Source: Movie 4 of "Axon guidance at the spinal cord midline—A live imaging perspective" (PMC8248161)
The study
The authors culture the intact spinal cord of the chicken embryo and use live imaging to follow individual axons and their growth cones at the floor plate, the intermediate target at the ventral midline.

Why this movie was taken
It is part of the basic description of axon growth in unperturbed cords and was used for kymograph analysis. One side of the neural tube was electroporated in ovo at stage HH17-18; the cord was dissected about a day later (HH22) and embedded ventral side down. Math1::tdTomato-F (membrane-targeted tdTomato) labels dI1 commissural neurons and their axons, shown in black on a light background. Single panel, rostral up. Short black dashed lines at the bottom mark the two floor plate boundaries; the orange dashed line marks the midline. Each frame is a maximum projection of a z-stack (spinning disk, planes 1.5 µm apart), one every 15 min for 24 h; clock in hours. Scale bar 20 µm.

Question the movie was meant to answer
How do labelled axons grow in and around the floor plate over a day, and does their growth vary with position or time?

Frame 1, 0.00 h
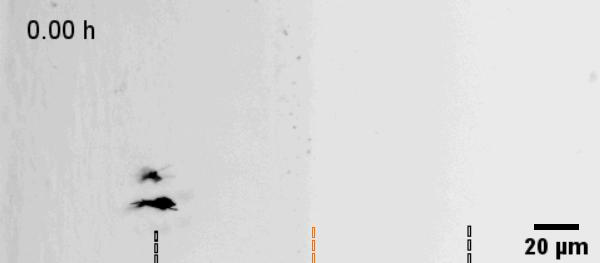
The first dI1 commissural axons are reaching the floor plate, and the crossing has barely begun. These neurons sit in the dorsal spinal cord and extend axons ventrally, drawn, as other work shows, by floor plate netrin-1 and Shh. Each growth cone then crosses the floor plate among its glial-like cells, using contact cues such as axonin-1/contactin-2 and NrCAM (PMC7946425). As it crosses, it gains sensitivity to repellents such as Slits, so it leaves on the far side and normally turns rostrally along the contralateral border. With only one side electroporated, every membrane-tdTomato axon should approach from that side, so the movie can test whether growth changes between entry, midline and exit, or as later axons follow earlier ones.

Two labelled tips, about 12 µm apart along the cord, now straddle the ipsilateral boundary. The more caudal one is elongated toward the midline, its front roughly 10 µm inside the floor plate; the rostral one extends fine filopodia the same way. Either could be one growth cone or several superimposed. Their trailing shafts are not seen, probably because they climb dorsally out of the imaged planes. The midline and contralateral half hold no labelled axons, so these first crossings can be followed from their start.

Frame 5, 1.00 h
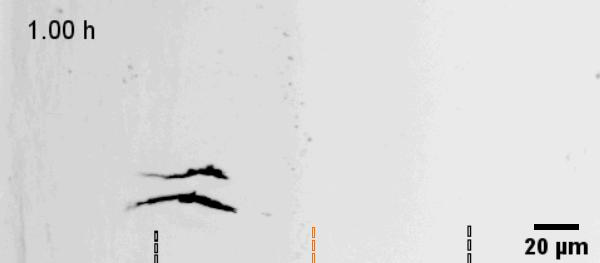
Both axons have entered the floor plate and are growing nearly straight toward the midline at about 25 µm/h, with no sign of being stopped by the ipsilateral boundary. Their fronts are now roughly 32–36 µm inside, about halfway to the midline. Behind each growth cone a shaft lengthens while its rear stays put and fades just outside the boundary, supporting the idea that it climbs dorsally there.

The two tips move differently. The rostral one advances fairly steadily, whereas the caudal one alternates: at 0.75 h it slows and spreads, with protrusions pointing rostrally and backward, then by 1.00 h it has withdrawn these and extended a narrow front about 10 µm. That fits a growth cone sampling neighbouring floor plate cells, then probably stabilising actin and microtubules along the favoured direction. However, the swelling left at the spread position could instead be a second axon following the first.

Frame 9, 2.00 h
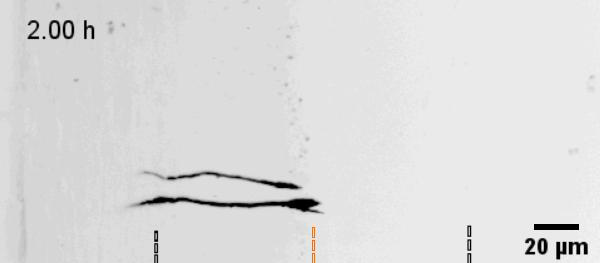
The two commissural axons have crossed the first half of the floor plate, and the caudal one now reaches just over the midline. Its foremost protrusion is about 5 µm beyond, while the rostral tip is about 5 µm short. Their averages, about 37 and 32 µm/h, exceed the previous hour's 25, but two axons are too few to show a position effect.

The caudal growth cone again alternates: it spreads into several finger-like protrusions and barely advances by 1.25 h, then sends out a narrow front and gains 10–13 µm per frame. It is broad and forked again at the midline, possibly sampling changed cues there, though it widened before, so this need not be midline-specific. The rostral cone stays slender, its last step shorter.

Shafts thin behind while the rostral one's bend stays put, so growth is at the tip. The earlier caudal swelling has resolved, weakening the second-axon idea, although a follower could have caught up.

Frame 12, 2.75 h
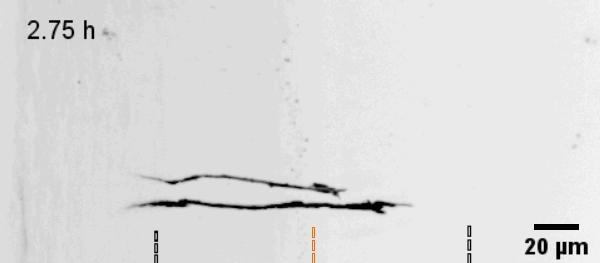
Both commissural axons are now across the midline and still heading straight for the contralateral border. Neither turns rostrally, consistent with the turn being triggered only at exit.

The caudal growth cone speeds up: its foremost tip gains about 9 µm, then about 15 µm in each of the next two intervals, reaching roughly 44 µm past the midline. That averages near 50 µm/h, though part of the last step is a thin filopodium and the main front advances closer to 40–45 µm/h. It is broad and blunt during the slower step, slender by 2.50 h, then forks again behind the filopodium.

The rostral cone gains only 2–3 µm at first, then crosses by 2.50 h and extends about 15 µm beyond, averaging near 27 µm/h. Just past the midline it becomes forked, with a rostral lobe that is either a protrusion or a following axon's tip.

A brief midline pause is plausible, perhaps from changed adhesion or signalling, but the two cones differ, so neither the pause nor the faster second half is yet a general rule.

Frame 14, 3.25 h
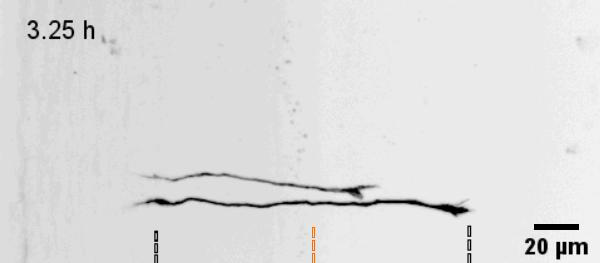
The caudal commissural axon has reached the contralateral floor plate border, where the turning decision is expected. Its main front advances about 16 µm in each interval (roughly 64 µm/h), filling in behind the filopodium it had sent ahead. The growth cone is compact and torpedo-shaped at 3.00 h, then longer, with a fine rostral filopodium, at the border. The cone itself lies slightly caudal to its shaft, so this is probably sampling of exit cues, not yet a turn.

It covered the second half at about 55 µm/h, against roughly 32 in the first, possibly reflecting emerging repulsion from floor plate Slits or weaker adhesion.

The rostral axon does not share this acceleration: its foremost tip gains about 10 µm, then 4, to about 30 µm past the midline. Its cone forks, one branch probing toward its neighbour's shaft without visibly joining it. The lobe at the midline shrinks and vanishes, favouring a transient protrusion over a following axon.

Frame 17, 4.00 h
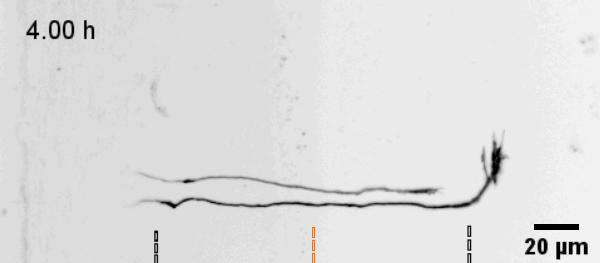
The leading commissural axon makes its navigational choice just beyond the contralateral border and turns rostrally. At 3.50 h its growth cone changes from a torpedo into a broad star, with filopodia reaching rostrally, onward and caudally; its bulkiest lobe is caudal, so direction still looks unsettled. By 3.75 h the longest protrusions are mostly rostral, and by 4.00 h the cone lies about 20 µm rostral along the border, its shaft curved behind it. Thus exploration precedes biased protrusion, then rapid growth. In chick, other work attributes this bias to longitudinal Shh (repulsive) and Wnt (attractive) gradients, probably acting here through selective filopodial stabilisation.

The follower gains about 5, 7, then 15 µm, its forked cone narrowing as it nears the border, still unturned. It therefore also speeds up in the second half, only later than the leader did.

A faint curved profile near the ipsilateral boundary may be another arriving axon, but one frame cannot establish this.

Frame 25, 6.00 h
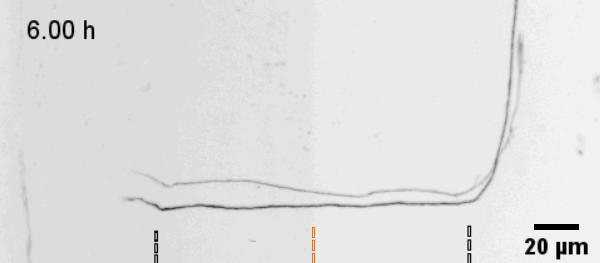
Both commissural axons have now completed exit and turned rostrally. The leader elongates along the contralateral border at about 90 µm/h until 4.50 h, faster than its crossing, then at about 45 µm/h, and its growth cone leaves the field by 5.25 h. The compact cone and a shed trailing filopodium suggest exploration has given way to directed growth.

The follower repeats the leader's choice. At 4.25 h its cone veers onto the leader's shaft, perhaps through adhesion molecules such as L1/NgCAM, then emerges beyond the border by 4.75 h. There it nearly stalls and spreads into a star with rostral and caudal filopodia at 5.25 h, before advancing rostrally at about 60–85 µm/h. It settles a few micrometres lateral to the leader, so the leader may guide it but is not its only track; its own sampling suggests it also reads local cues.

The leader's crossing shaft straightens by 6.00 h, probably under tension, whereas the follower's keeps its bends. The suspected new axon near the ipsilateral boundary vanished by 4.25 h, so that suggestion is not supported.

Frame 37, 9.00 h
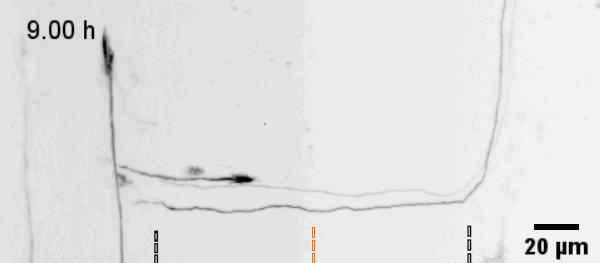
A second wave of growth begins, and the two axons behave differently. A new commissural axon enters the floor plate in line with the earlier follower's shaft. Its cone widens at entry, reaches about 45 µm inside (some 25 µm short of the midline), and averages near 28 µm/h, with slow and fast spells. That resembles the first axons' entry, so a pre-existing axon gives no obvious speed advantage here. It separates from the shaft by a few micrometres, so it probably uses both axonal and floor plate contacts.

From 7.75 h another cone arrives from caudal, just outside the ipsilateral boundary, and runs rostrally at about 60–80 µm/h without entering, matching the post-crossing rate. In chick, dI1 axons project rostrally on either side of the floor plate (PMC2704203), so it could be an ipsilaterally projecting dI1 axon, or a crossed axon from a few labelled neurons on the other side; strictly one-sided labelling is no longer certain.

The follower's tip has left the field. The leader's crossing shaft becomes wavier while its longitudinal part shifts about 5 µm toward the midline, so the crossing segment has probably slackened.

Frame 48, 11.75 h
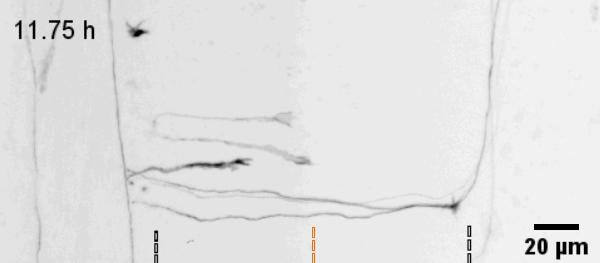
Commissural traffic rises sharply: the second-wave axon crosses while three more tips enter the floor plate. The crossing axon passes the midline by 10.00 h without an obvious stop, leaves the earlier follower's shaft and converges on the leader's. By 11.75 h its cone spreads at the contralateral border, apparently sampling exit cues before turning. It averages about 34 µm/h beyond the midline, barely above its first-half pace, so strong second-half acceleration is not universal.

Entry also varies. One cone stays spread into a star outside the ipsilateral boundary until about 10.50 h, then narrows and advances at roughly 30 µm/h, so the boundary can delay some axons though it did not visibly stop the first two. Rostral to it, two tips share a U-shaped base, either a branched axon or two axons in contact. One pauses, then surges to the midline; the other slows as it approaches.

Another axon runs rostrally along the contralateral border from caudal, probably having crossed outside the field.

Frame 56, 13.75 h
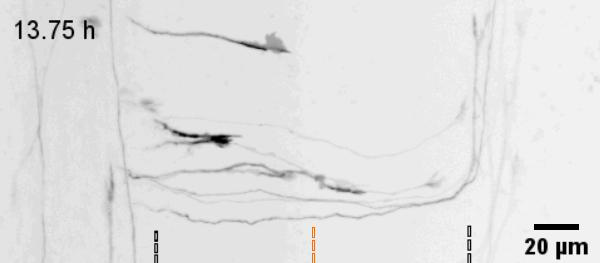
The floor plate now carries several commissural axons at different stages at once, and growth varies more by axon than by position. The second-wave axon takes about an hour to choose at the contralateral border: its cone spreads caudally, then into a star by 12.50 h, before growing rostrally at about 50–80 µm/h, as the first two did.

Of the former U-shaped pair, the rostral tip averages nearly 60 µm/h across the midline, whereas the caudal one hesitates about 25 µm beyond it until 13.00 h, then advances at about 40 µm/h to some 55 µm beyond. The rostral axon bends rostrally 30–35 µm before the border with no labelled shaft ahead of it, so turning is not strictly confined to exit; it may sense longitudinal cues early. The former star-shaped cone runs onto the caudal axon's shaft by 12.75 h, yet slows from about 37 to 19 µm/h past the midline, so a shaft to follow does not ensure speed.

Farther rostral, an axon leaves its starlike entry state after 12.50 h, advances near 47 µm/h, then slows and fans out just before the midline. Two newer tips enter separately and converge by 13.50 h, probably through axon–axon adhesion, then barely advance.

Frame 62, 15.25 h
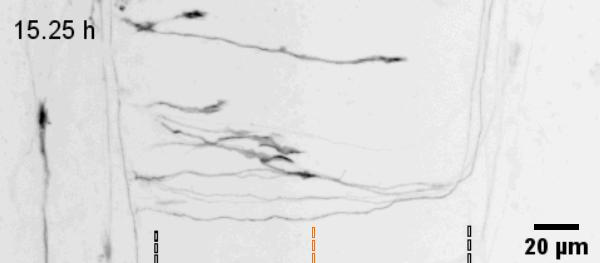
The midline is now a brief pause rather than a barrier, and several axons slow only after it. The rostral commissural axon that had fanned out narrows and crosses by 14.00 h. It moves at nearly 60 µm/h for half an hour, then averages about 22 µm/h, ending roughly 40 µm beyond, while the broad lobe left behind is resorbed. The former star-shaped axon, stalled 20–25 µm past the midline, restarts after 14.00 h at about 45 µm/h. It was already lying on its neighbour's shaft while stalled and only later nears the older bundle, so new contact is unlikely to have triggered the restart. That neighbour, the caudal axon of the former U-shaped pair, exits and turns rostrally by about 14.25–14.50 h.

The converged pair separates by 14.25 h. One cone veers caudally onto an earlier shaft and reaches the midline, there becoming compact and nearly stalling; the other advances separately. A curved tip then appears beside the first cone's broad veil, either a side branch or a follower. Their contact was therefore transient, with adhesion probably competing with floor plate cues.

Two more axons enter rostrally; one slows and forks. Outside the ipsilateral boundary, two cones run rostrally at 60–70 µm/h, so longitudinal growth remains generally faster than crossing.

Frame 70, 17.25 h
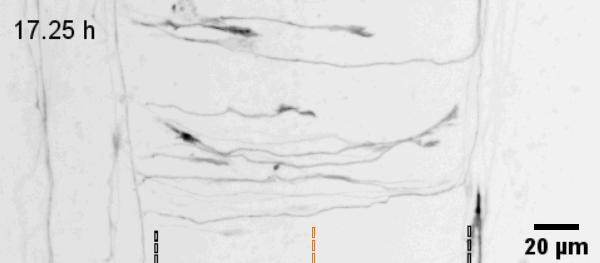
At least one commissural axon appears to choose its path by discarding a branch. The tip that had stalled at the midline on an older shaft withdraws about 20 µm by 16.00 h, leaving a bulb hanging from the parent axon, while the curved tip beside it crosses at about 35 µm/h. This favours a side branch over the follower I considered, probably with microtubules stabilised in one branch and lost from the other.

Midline behaviour remains individual. A solitary axon reaches it at about 35–40 µm/h, then stalls and probes from 16.25 to 17.00 h; farther rostral, another passes at 35–45 µm/h without an obvious stop.

At exit, the rostral axon spreads into a broad fan from 15.75 to 16.50 h, starting some 15 µm short of the border, then turns rostrally by 16.75 h and leaves the field by 17.25 h. Another axon bends rostrally about 30 µm before the border, but its cone had reached the faint shaft of the earlier early-bending axon by 16.25 h, so it may be following that track rather than sensing longitudinal cues itself. The crossing branch converges on it by 16.75 h. Meanwhile a star-shaped cone waits outside the ipsilateral boundary until after 16.50 h, then enters, so entry too can involve a pause.

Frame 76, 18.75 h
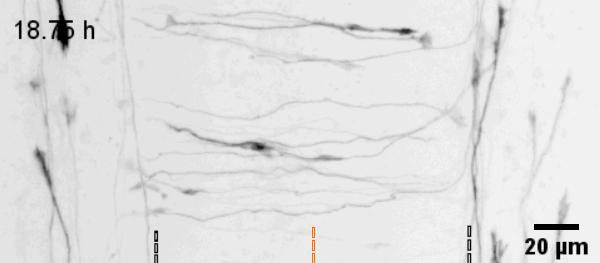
Post-crossing axons now sort into several longitudinal tracks, not just one along the contralateral border. The commissural axon that bent early fans out at exit at 17.50 h, crosses the border bundle and grows rostrally lateral to it. A strongly labelled cone from caudal reaches the same place and splits at 18.00 h; one tip stays on the border, the other goes lateral, both at about 50–55 µm/h. They are either two fasciculated axons parting or one branching. Farther lateral, two more tips diverge.

In the floor plate, the solitary axon stalled at the midline restarts, peaks near 70 µm/h, then slows and fans out before the border. Rostrally, one axon stalls about 25 µm past the midline until its follower, crossing unpaused at nearly 50 µm/h, reaches it; contact may have helped it restart. The retracted branch's bulb disappears by 18.25 h, consistent with pruning.

Ipsilaterally, a labelled tip enters from rostral, possibly a caudally growing axon.

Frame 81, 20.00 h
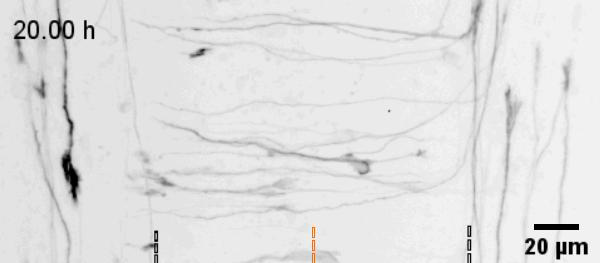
An axon on the ipsilateral side is growing caudally, confirming the earlier suggestion. Its strongly labelled growth cone advances about 65 µm, trailing its shaft rostrally, while neighbouring cones grow rostrally. Its overall pace, roughly 50–55 µm/h, matches a rostrally growing cone beyond the contralateral border. Opposite headings at similar speed suggest that longitudinal cues are read differently by different axons; this one may be an unusual dI1 axon or a descending axon from farther rostral. The cone alternately splays and compacts without stopping.

In the floor plate, the strongly labelled follower spreads before the midline at 19.00–19.25 h, then narrows and crosses by 19.50 h at about 35 µm/h overall. By 20.00 h its cone is hooked about 25 µm beyond, possibly probing a turn.

The rostral pair, converged near exit, fans out just before the contralateral border for about 45 min, then turns rostrally by 20.00 h. Exit thus remains the most consistent sampling site, although entry and midline pauses also occur.

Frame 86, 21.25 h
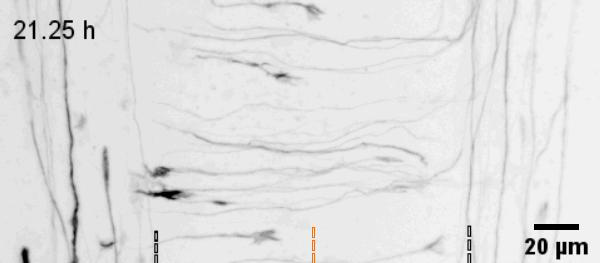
The hooked commissural axon resolves its choice by abandoning the hook. By 20.25 h it has a new front about 20 µm ahead, along an earlier axon's path, while the lobe left behind thins and is lost by 21.00 h, as a faint neighbouring cone passes the same place. So the hook was probably a transient side protrusion, not the turn I suggested. The earlier axon's faint tip curves caudally at 20.25 h, and by 20.75 h the strongly labelled front bends along the same curve and nearly stalls about 19 µm before the exit, so it is probably tracking that neighbour.

Entry again differs between axons. One cone lingers at the ipsilateral boundary, gaining under 10 µm, while a strongly labelled neighbour appears outside as a compact cone at 20.50 h, elongates and gets about 15 µm inside by 21.25 h. Two others advance at roughly 33–45 µm/h and spread 5–15 µm before the midline, whereas two faint cones cross without stopping.

Ipsilaterally, the caudally growing axon slows to about 30 µm/h before leaving the field. A rostrally growing axon appears to gain nearly 35 µm in one interval, the fastest step so far if it is the same tip.

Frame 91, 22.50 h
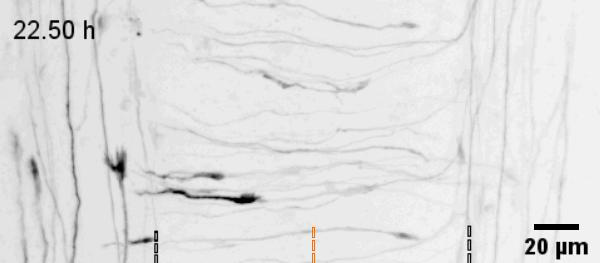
Floor plate growth cones leave their sampling states, but then change speed in opposite ways. The two commissural axons that had spread before the midline both cross by 21.75 h without stalling there. The caudal one narrows and accelerates from about 40 to 60–65 µm/h. The rostral one pauses for about 15 min some 8 µm beyond, forks, then surges. A third axon instead slows after crossing, from about 70 to 20 µm/h. Thus position alone does not set speed; each cone's adhesion and cytoskeletal state probably matters too.

At entry, the lingering cone sends out a thin leading process, then its body follows. Its strongly labelled neighbour trails a lengthening shaft, advancing slowly before reaching about 40–50 µm/h. The previously hooked axon's visible end remains about 18 µm short of the exit and no longer carries a cone, while a faint neighbour reaches it at 21.50 h, passes it by 21.75 h and continues to the border. So the exit stays open, and the halt is particular to that axon unless a dim front has gone on.

Outside the ipsilateral boundary, one cone runs rostrally at about 65–95 µm/h. Another, at 40–55 µm/h, changes from a spindle to a splayed cone while still progressing, so spreading need not mean stopping.

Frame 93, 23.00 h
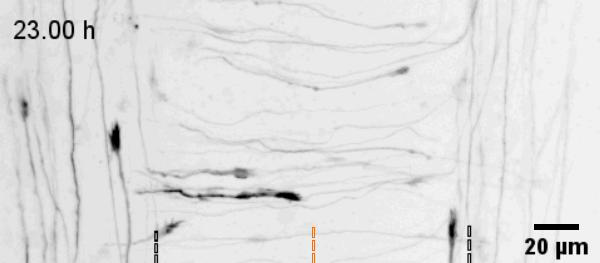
Axons turning or already running at the contralateral border grow steadily, while those entering and approaching the midline alternate between sampling and advance. One faint commissural axon has curved rostrally and advances at about 55 µm/h just inside the marked contralateral border. Caudal to it, a strongly labelled cone enters the field on the same track and gains about 20 µm in 15 min (roughly 80 µm/h), presumably having crossed elsewhere. By now, however, the first longitudinal shafts on both sides lie some 12–15 µm closer to the midline than when they grew, so this track may run along the tissue's true border rather than inside the floor plate.

A commissural cone fans out at the ipsilateral boundary at 22.75 h, then narrows and slants about 11 µm inside. The strongly labelled axon near the midline repeats this cycle, gaining about 5–7 µm while broad, then 11 µm once elongated. Its neighbour advances 10 µm, then nearly stalls, blunt-ended. Protrusions are probably being tested before microtubules consolidate one.

Past the midline, the axon that surged narrows and slows from about 48 to 24 µm/h. Outside the ipsilateral boundary, the splayed cone slows to about 25 µm/h as it resorbs a trailing lobe and compacts, so compactness does not guarantee speed.

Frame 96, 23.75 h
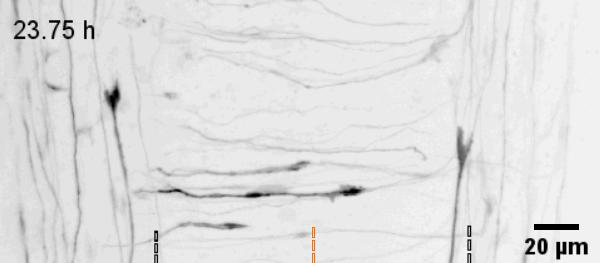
The system ends the day still busy, with each growth cone alternating between sampling and advance. The strongly labelled commissural axon crosses the midline without stopping, at about 40 µm/h, even while its cone spreads a caudal lobe. By 23.75 h it is compact about 24 µm beyond, leaving a thin remnant of that lobe, so probing and progress can overlap. Its blunt-ended neighbour gains about 12 µm, stalls for 15 min, then reaches the midline. The recently entered cone gains only 3 µm while compact, then narrows and advances at over 45 µm/h, probably as microtubules consolidate one protrusion.

The axon nearing exit advances about 23 µm/h and fans out roughly 10 µm before the border, tilted rostrally, as others did. The halted one stays hooked caudally about 18 µm short.

Longitudinal growth is not uniformly fast: the contralateral cone slows from about 65 to 40 µm/h as it forks where crossing axons join, and the ipsilateral one averages only about 20. Sampling therefore recurs along the whole path, most consistently at exit.

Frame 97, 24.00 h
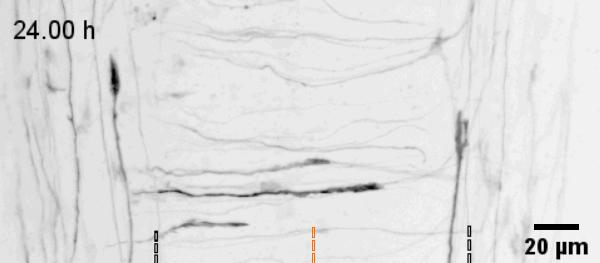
The last interval shows growth cones still switching states independently. Outside the ipsilateral boundary, the rostrally growing cone resolves its two-lobed front into a spindle and gains about 11 µm (roughly 43 µm/h, double its recent pace), leaving a small swelling on its shaft. One lobe has probably been stabilised by microtubules and the other resorbed.

In the floor plate, the strongly labelled commissural axon elongates to about 31 µm past the midline, at roughly 33 µm/h. Its neighbour also advances about 8 µm and crosses, so its earlier halt was not a midline block. The recently entered cone thins but its tip barely moves, so a slender shape does not guarantee advance.

Near exit, the fanned cone remains starlike without turning, and the caudally hooked axon stays put. The contralateral cone, still forked, slows to about 26 µm/h.

Over the day, growth is saltatory: position biases it, most clearly through sampling at exit, but individual variation is large, and I see no clear slowing with time.

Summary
DI1 commissural axons cross the floor plate by repeatedly sampling their surroundings, extending and, at exit, choosing a direction. Other work attributes attraction to netrin-1 and Shh, crossing to contact cues, expulsion to Slits, and rostral turning to Shh and Wnt gradients. This movie shows only the resulting behaviour.

At 0.00 h two growth cones stand at the ipsilateral boundary. The leader crosses the roughly 140 µm floor plate by 3.25 h, spreads into a star at 3.50 h and has turned rostrally by 4.00 h. The follower exits by 4.75 h and also turns rostrally. A second wave enters from 6 to 9 h, and traffic rises sharply by 11.75 h. Later axons converge on earlier shafts, separate, or pause at entry, around the midline or near exit. By 18.75 h post-crossing axons occupy several longitudinal tracks. At 24.00 h cones are still crossing, so the tissue remained permissive for growth all day. Meanwhile the first longitudinal shafts on both sides drift 12–15 µm toward the midline, so late positions relative to the fixed boundary marks are approximate.

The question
The movie answers partly. Axons grow in bursts, usually about 20–50 µm/h while crossing, with peaks near 60–75 µm/h. Longitudinal growth often reaches 50–100 µm/h, but falls to 20–40 µm/h in some late cones. Position matters most clearly at exit, where cones fan out before turning (3.50–4.00, 5.25, 12.50, 15.75–16.50 and 19.00–19.75 h); enlarged cones at exit were also measured in control cords elsewhere (PMC7946425). Entry and midline pauses are inconsistent: some axons cross without stopping (10.00, 23.75 h), while one stalls at the midline (16.25–17.00 h). The first two axons sped up in the second half, but others kept pace or slowed. That fits control cords in other work, where average speed was 26 µm/h in both halves (PMC7946425). I see no clear slowing with time; my tip estimates, from overlapping axons in one cord, cannot replace kymographs across many axons.

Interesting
1. One axon bends rostrally 30–35 µm before the contralateral border with no labelled shaft ahead (13.00–13.75 h). It may sense longitudinal cues before exit. A second early bend (17.00 h) follows a cone reaching the first axon's shaft, so it may be copied; unlabelled axons could have steered the first. Disturbing Shh or Wnt signalling and scoring bend position, with all axons labelled, would test this.

2. One ipsilateral axon grows caudally (18.75–21.25 h) beside rostrally growing ones. Chick dI1 axons are reported to project rostrally on either side (PMC2704203), so it may be an unusual or misrouted dI1 axon, or a descending axon of another type. I am confident of its direction, not its identity. Sparse labelling with tracing to the cell body, plus dI1 markers, would resolve it.

3. A stalled axon restarts by 18.25 h just as a follower reaches it, whereas another restarts after 14.00 h although it had lain on a neighbour's shaft throughout its stall. Contact from behind may promote advance, but one case could be coincidence, and shaft contact alone does not suffice. Comparing restart rates with and without contact, then ablating followers or blocking L1/NgCAM, would test this.

